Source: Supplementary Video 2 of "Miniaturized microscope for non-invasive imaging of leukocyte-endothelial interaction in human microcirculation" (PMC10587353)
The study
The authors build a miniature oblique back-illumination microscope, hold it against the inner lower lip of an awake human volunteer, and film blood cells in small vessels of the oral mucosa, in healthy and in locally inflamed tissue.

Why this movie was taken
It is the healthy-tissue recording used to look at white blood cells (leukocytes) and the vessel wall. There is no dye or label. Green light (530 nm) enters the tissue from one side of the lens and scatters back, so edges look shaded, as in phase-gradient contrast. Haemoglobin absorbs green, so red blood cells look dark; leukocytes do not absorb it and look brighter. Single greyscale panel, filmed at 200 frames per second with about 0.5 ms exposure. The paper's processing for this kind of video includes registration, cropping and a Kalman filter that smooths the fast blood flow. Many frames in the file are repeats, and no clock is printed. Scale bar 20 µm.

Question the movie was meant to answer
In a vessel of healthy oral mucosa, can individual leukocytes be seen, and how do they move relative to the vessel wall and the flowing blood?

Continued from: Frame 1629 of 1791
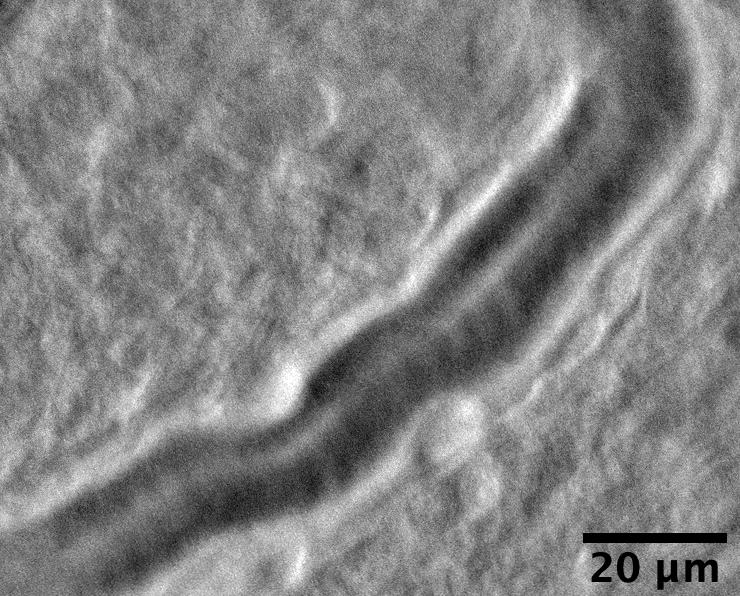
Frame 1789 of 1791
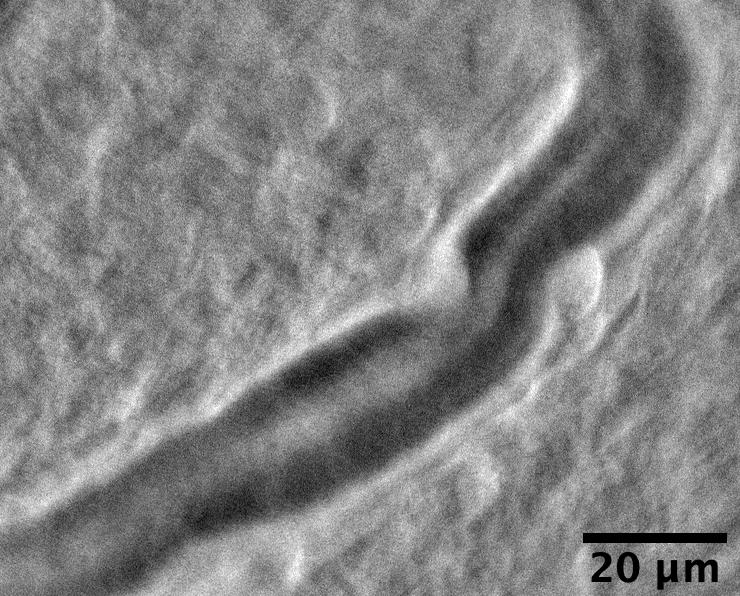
Both leukocytes keep rolling along opposite walls toward the bend, more slowly than when they arrived. The inner-wall cell advances about 28–30 µm: nearly 10 µm in the first step, then mostly 3–5 µm. The outer-wall cell covers about 25 µm; after its earlier 15 µm step it slows to about 7, then 3, before recovering to about 5 µm. More selectin bonds could explain the braking, but because both cells slow at about the same stage, a brief drop in flow may also contribute.

The inner cell changes from round to wedge-shaped, rounds again, then ends broad against the endothelium, consistent with reversible deformation under shear. The outer cell dents the red-cell column as it moves, supporting a position inside the lumen. Together they narrow the red-cell stream from about 17 to about 11–12 µm, roughly two-thirds, yet its pattern keeps changing and the lumen refills behind them.

Over the whole recording, leukocytes are repeatedly caught and roll through this healthy venule, the last two still in view, without sustained arrest or visible transmigration.

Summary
This lip-mucosa vessel, probably a postcapillary venule, carries fast red cells while its endothelium briefly slows leukocytes. In other venules, red cells push leukocytes outward and short-lived selectin bonds make them roll; the movements here fit that, though no bonds are visible. Times are frame numbers, because repeated frames prevent reliable conversion to seconds.

Two slow pale bodies are present from frame 1. One reaches the inner wall by 49–221 and creeps unevenly into the bend until about 700; the other leaves the outer wall, runs ahead out of focus and is lost in the bend before 413. A further cell brakes on the outer wall at about 400 and another on the inner wall at about 540, so three roll together around 649. Another outer-wall cell follows by 957; all are gone by about 1100, and a spell of mainly red cells follows. From about 1230 rollers return to both walls. A slow outer-wall cell (from about 1390) and an inner-wall cell (from about 1510) are still rolling at 1789, where they narrow the red-cell stream to about two-thirds, but blood still passes.

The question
The movie answers clearly that single leukocytes can be seen without label: rounded, pale bodies about 8–10 µm across stand out against haemoglobin-dark blood (frames 413, 693, 1789). It answers only partly how they move. They advance along both walls toward the bend, stop-and-go, at about 0.1–0.25 µm per frame once braked, roughly a tenth of the blood's 2 µm per frame or less. Several come in fast and brake within a few frames (about 400, 540, 1265, 1510), which looks like capture. That fits rolling, and in flow chambers the breaking of a single tether makes a rolling neutrophil jump forward (PMC4928115), but rotation and bonds are not resolved here, and some cells may touch the wall out of focus. None shows sustained arrest or visibly crosses the endothelium; in the study's inflamed-tissue recording, clustered leukocytes hold their places. Rolling under the tongue of non-infected people, with few adherent cells, has been counted before (PMC6164176). Absolute speeds are uncertain, and one vessel cannot define the healthy norm.

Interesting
A dark pocket recurs just downstream of inner-wall leukocytes (frames 413, 821, 1789). Red cells may linger in the sheltered flow, briefly pressing on the roller or changing local shear. Outer-wall cells carry their dark band mainly on the luminal side instead, so either sheltering or illumination direction may matter. Confidence is moderate to low. Unfiltered fast imaging, reversed illumination and a weakly absorbed wavelength would test it.

A pale streak often separates two red-cell bands (957, 1181), unlike the usual dense red-cell core. It could be plasma between streams that merged upstream. Confidence is low to moderate, since optics could mimic it. Imaging upstream for a junction and tracking red cells at several focal depths would decide.

The slowest cell, on the outer wall, moves off just as another is caught opposite it (about 1510), and both later surge together (about 1600–1640). Rollers may load each other by narrowing the channel, or a flow pulse may drive both. Confidence is low, from one pair. Red-cell velocity measured at the same site would separate these.

